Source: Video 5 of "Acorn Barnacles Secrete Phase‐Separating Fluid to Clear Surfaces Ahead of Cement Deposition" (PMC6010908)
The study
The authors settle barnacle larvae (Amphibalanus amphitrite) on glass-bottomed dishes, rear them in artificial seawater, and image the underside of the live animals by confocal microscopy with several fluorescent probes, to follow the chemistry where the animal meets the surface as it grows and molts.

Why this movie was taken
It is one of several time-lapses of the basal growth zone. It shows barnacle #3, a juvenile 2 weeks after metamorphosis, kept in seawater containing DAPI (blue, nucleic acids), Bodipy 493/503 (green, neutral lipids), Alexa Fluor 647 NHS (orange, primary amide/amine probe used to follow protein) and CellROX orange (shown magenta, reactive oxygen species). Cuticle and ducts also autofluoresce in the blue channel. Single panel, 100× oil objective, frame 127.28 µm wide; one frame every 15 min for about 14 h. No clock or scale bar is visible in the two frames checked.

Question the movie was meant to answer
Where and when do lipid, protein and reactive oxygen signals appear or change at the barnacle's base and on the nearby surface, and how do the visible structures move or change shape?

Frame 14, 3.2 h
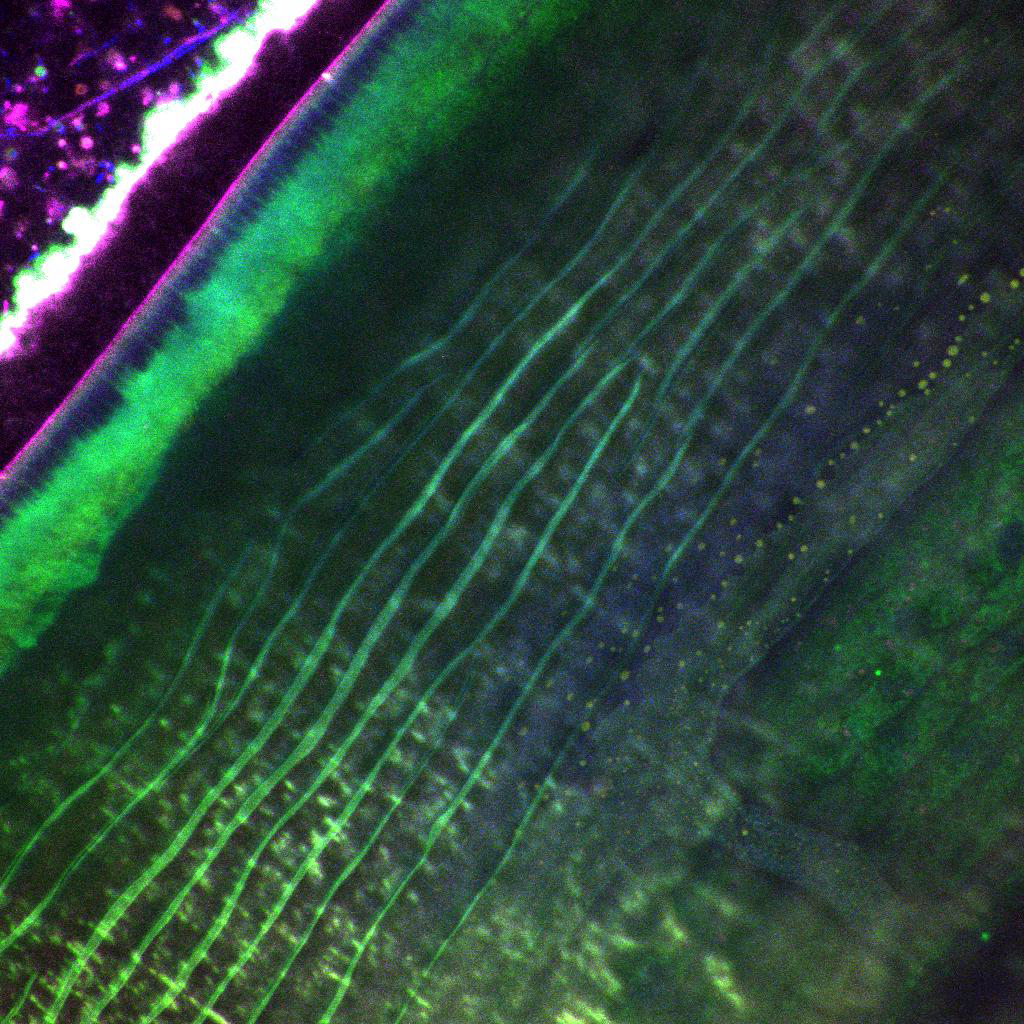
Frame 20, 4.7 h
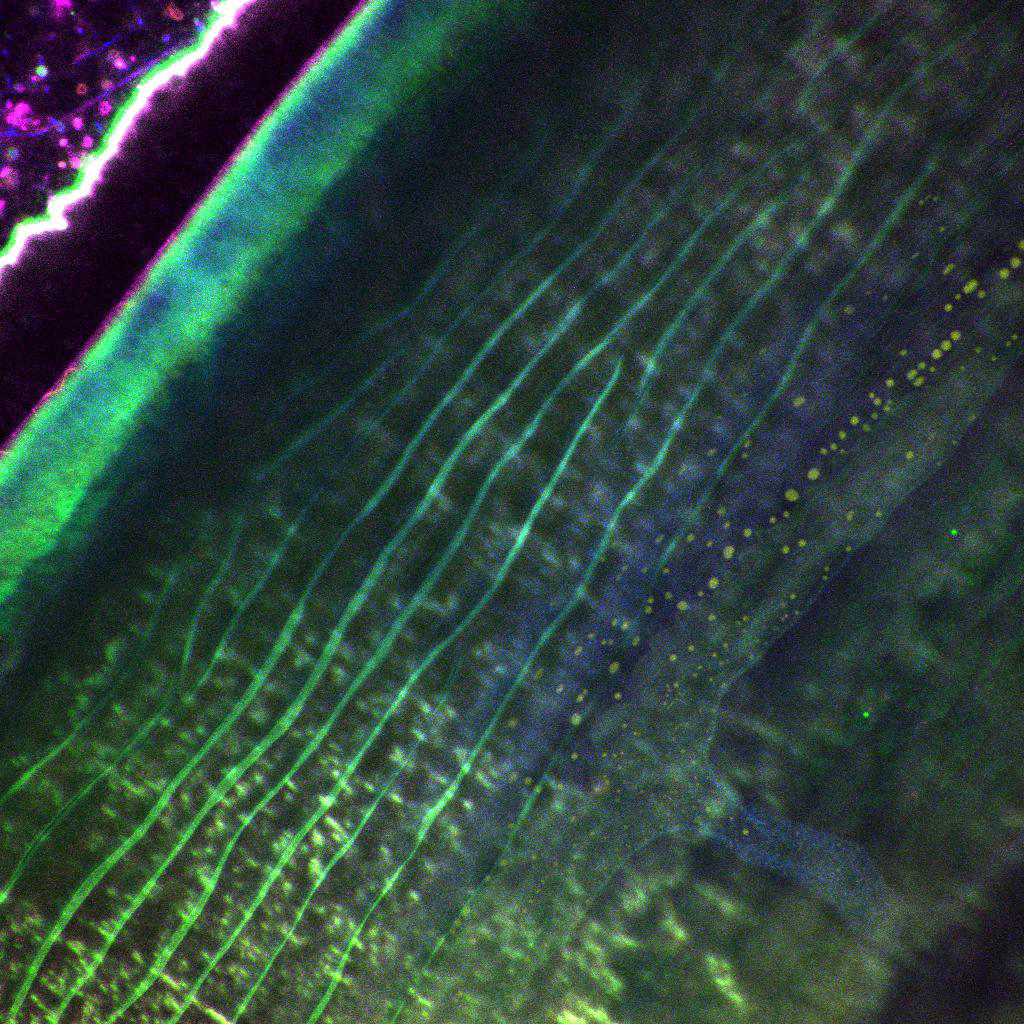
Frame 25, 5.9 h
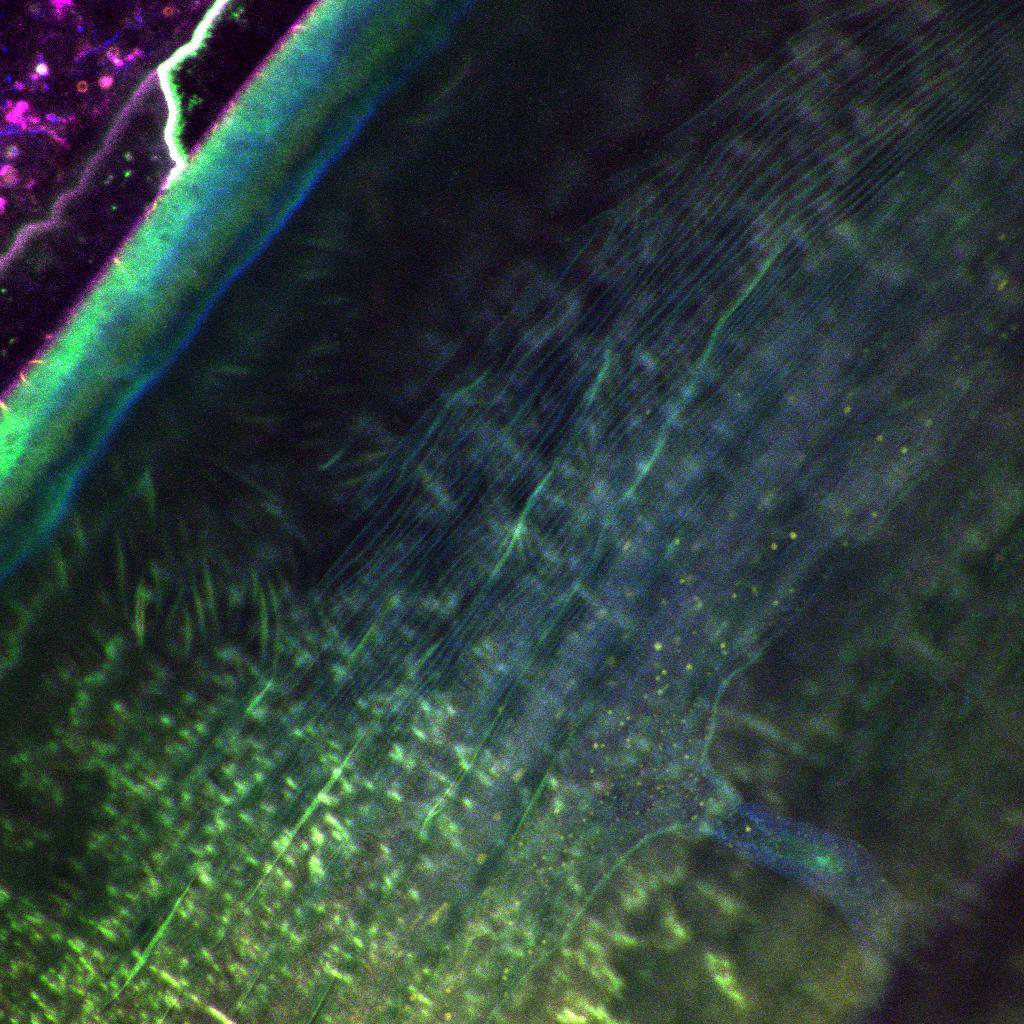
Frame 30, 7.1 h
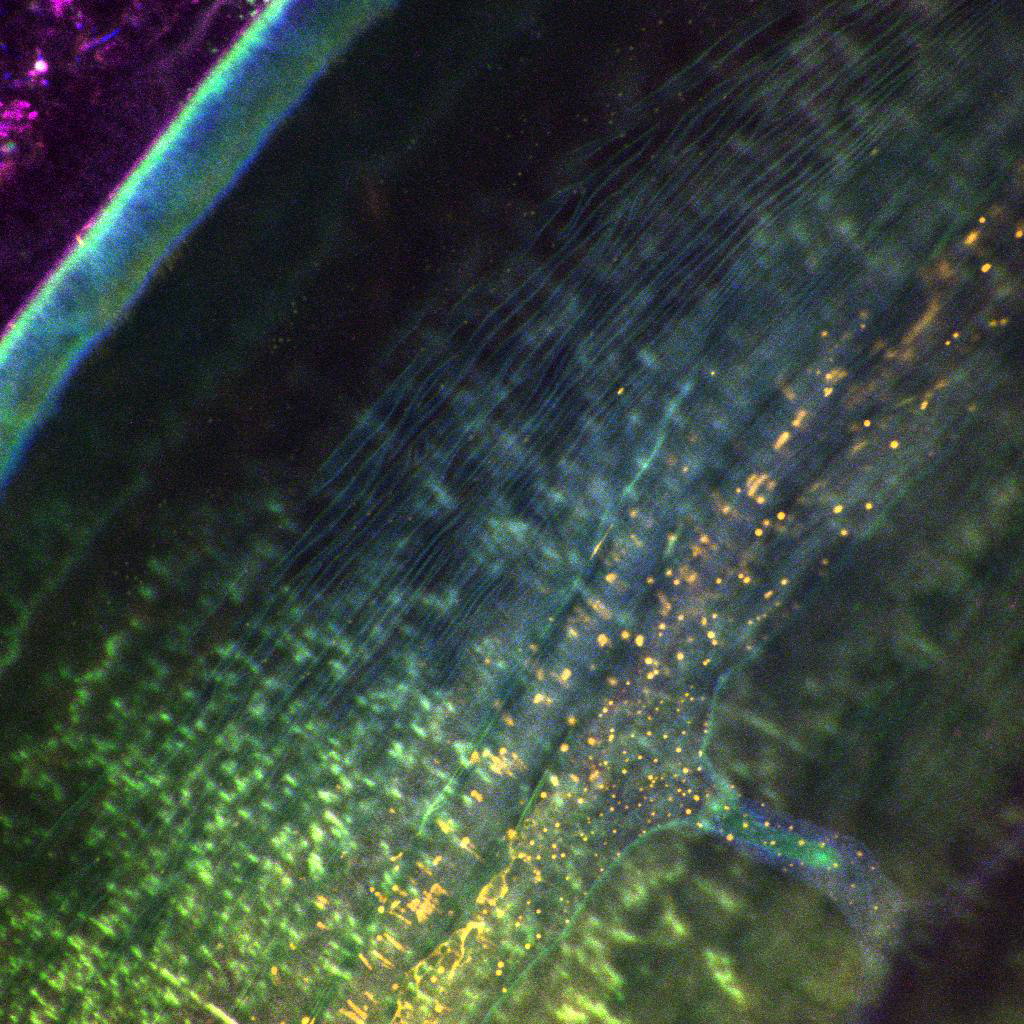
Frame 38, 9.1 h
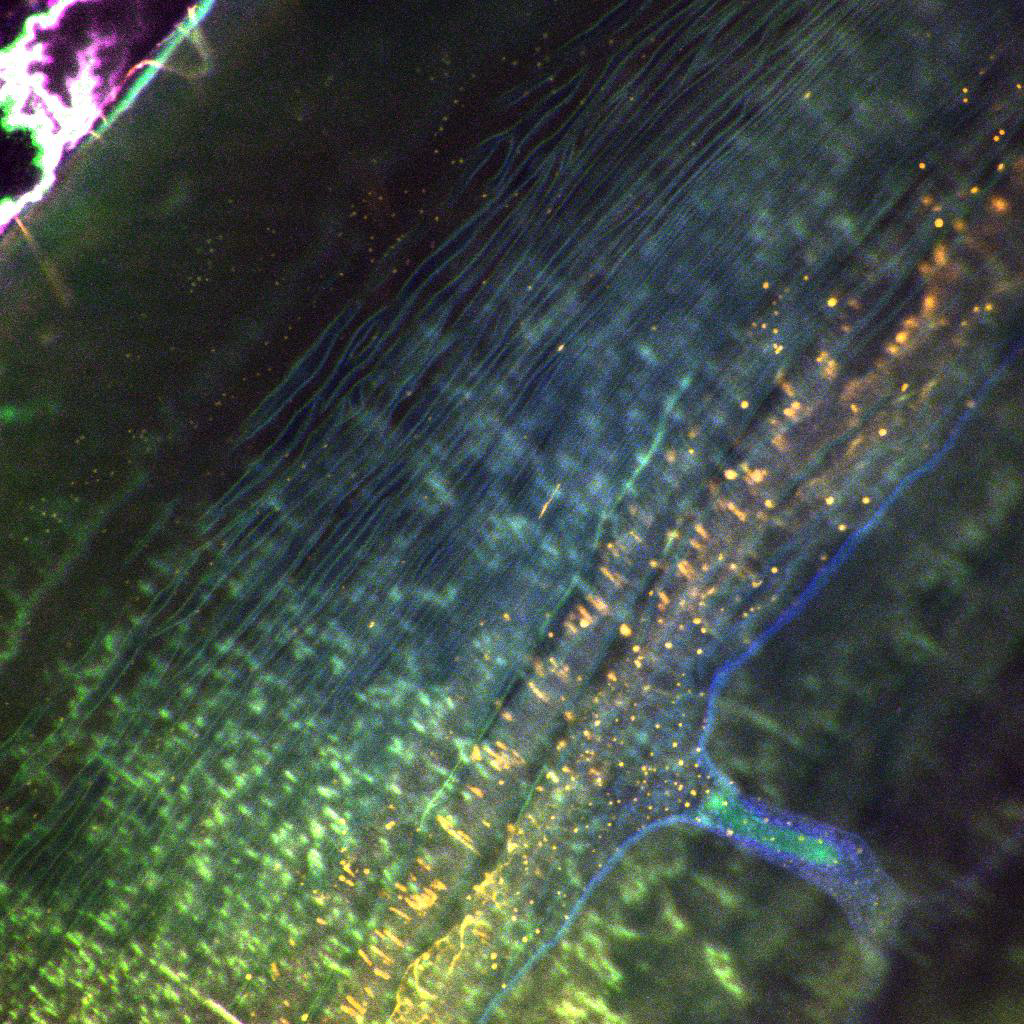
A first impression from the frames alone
Three distant events fall together near 5 h: interface bends to the rim, large folds open, inner droplets smear and disappear. Frames: at 4.7 h the outer line is continuous, the long folds are intact and the inner droplets are rounded. By 5.2 h a boundary has bent back to the margin, with Bodipy-positive droplets on one side and a dark gap on the other. The outer folds have become leaf-like loops, and the inner droplets are elongated and fewer. Fold loss then runs from the rim inward by 5.9 h. Margin advance is faster afterwards (notes). Inference: one mechanical trigger, such as a hydrostatic pressure change or separation of old from new cuticle, may act across about 100 µm within one or two intervals. This would link surface treatment at the rim to cement reorganisation farther in. Chance overlap or a change in focal height remains possible.

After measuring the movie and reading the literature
Old barnacle base skin gives way at molt
Within half an hour the stretched old skin under a growing barnacle gives way and its big folds turn to shreds, a molt seen in 3 of the 4 animals filmed and already described by the authors; a row of oily droplets fades at about the same time, clearly so in 2 of those 3, while the fluid outside the rim starts changing earlier.

First, the limits. A pressure trigger cannot be tested in these movies, fold speeds were measured in one animal only, and the droplet result fails to repeat cleanly in one of three animals.

Under a growing barnacle two skins lie on top of each other before a molt: the old cuticle against the glass and a new, finely pleated one above it. The first reader saw three zones change near 5 h and proposed a common mechanical trigger. The changes are real, but the largest of them is the molt itself.

For the first 20 frames the coarse folds slide outward, faster nearer the rim (4, 3 and 2 um/h in three bands), so the layer is being stretched. In the step from 20 to 21 they surge to 7, 5 and 3 um/h. One step later the inner folds stop, and hardly move again, while finer folds become visible and travel on. The outer folds open into shards at frame 22 and are lost from the rim inward. The duct and deeper texture do not change, which argues against a focus shift.

The collapse occurs in 3 of 4 animals: here, in barnacle #2 at frame 21 and in barnacle #1 at frame 33, where two movies show it at the same time in two planes, with deposits on the glass undisturbed. The paper prints barnacle #1 at that time as ecdysis, with a Z-stack of both layers, and says that the molted cuticle becomes taut and rips.

The droplet row fades at the same time in 2 of 3 animals: 20 to 6 over frames 20-22 here, 16 to 4 over frames 21-22 in barnacle #2. In barnacle #1 it dwindles before the collapse, from 10 to 3, with weak contrast. Smearing at the collapse is visible only here, and aspect ratios do not establish it. That slip shears the droplets is untested; the paper attributes smearing to growth.

The outer fluid is the weakest link. Droplets enter the gap at 21 and the boundary bends at 22, but the outer line had jumped at 15-18 and the rim restarted at about 18. Neither of the other two animals shows a bend at its collapse. Figure 4c appears to print this bend with folds gone, without discussing a link.

Separation of old from new cuticle, one of the reader's two suggestions, is right for the folds and possible for the droplets. A single trigger joining all three zones is not supported. The next step is imaging at tens of seconds through ecdysis, tracking granules against both layers.

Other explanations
(a) One pressure pulse or trigger drives all three zones (about 15%). For: gap droplets and fold surge share frame 21; rim and folds pause together at 11-12 and the fields slow together at 41, so the zones share some drive. Against: folds move at 14-17 while the rim is stalled; rim and outer line change speed 3-5 frames before the collapse; no interface bend at the collapse in the other 2 animals. Pressure was never measured, so this cannot be tested here.
(b) Focus shift (under 5%). For: coarse folds vanish as fine folds appear. Against: duct and deep texture steady in S5; collapse seen in both planes of #1. The same duct control is weak in S1 and S2 (correlation 0.29-0.50), though it shows no drop there at the collapse.
(c) Dropped frames or splice (under 3%). Against: no drop in the correlation of fixed structures.
(d) Granules fade through chemistry or dispersal rather than shear (about 35%). For: they return orange from frame 27, the paper reports green-to-orange change, and #1 declines before collapse. Against: in S5 most of the row is gone for about 5 frames before new signal appears.
(e) Chance overlap of the rim event with ecdysis (about 50% for that pair): 1 animal of 3.

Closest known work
Nearest, opened: PMC6010908 (source). Same event: ecdysis, tearing of molted cuticle, granule smearing, spread of the fluid. Left as new: fold speeds (stretch gradient, surge, arrest) in 1 animal, and loss of the granule row at the collapse in 2 of 3 animals. PMC4619306 (opened in passages): pre- and post-molt transcriptomes, a postecdysis stage of about 4 h; no live imaging of the base. Burden et al. 2012 and 2014, cited for peripheral cement and cuticle slip, did not come up in the searches and were not opened; they may contain related motion data. PMC6774972 (title and opening only): growth of balanid plates. Five searches found no report of rupture kinematics.

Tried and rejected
Not run: fold speeds in S1, S2 and S3; tracking of single granules; a null for chance overlap of rim and fold events. Not possible here: pressure, Z-stacks of S5, sampling faster than 15 min. Whole-field granule counts in S1 and S2 were swamped by tissue texture and showed no clear drop in S1 (107 at 32, 111 at 33, 136 at 34); row masks replaced them, and S1 contrast is still weak. Rim detection fails in some frames (15, 22-24 in one strip or the other); speeds use the frames that agree. Velocities after frame 22 in the 65-80 um band mix two layers and are not used. Gap green after frame 24 is contaminated by the advancing rim. Focus jump and splice were tested and rejected.

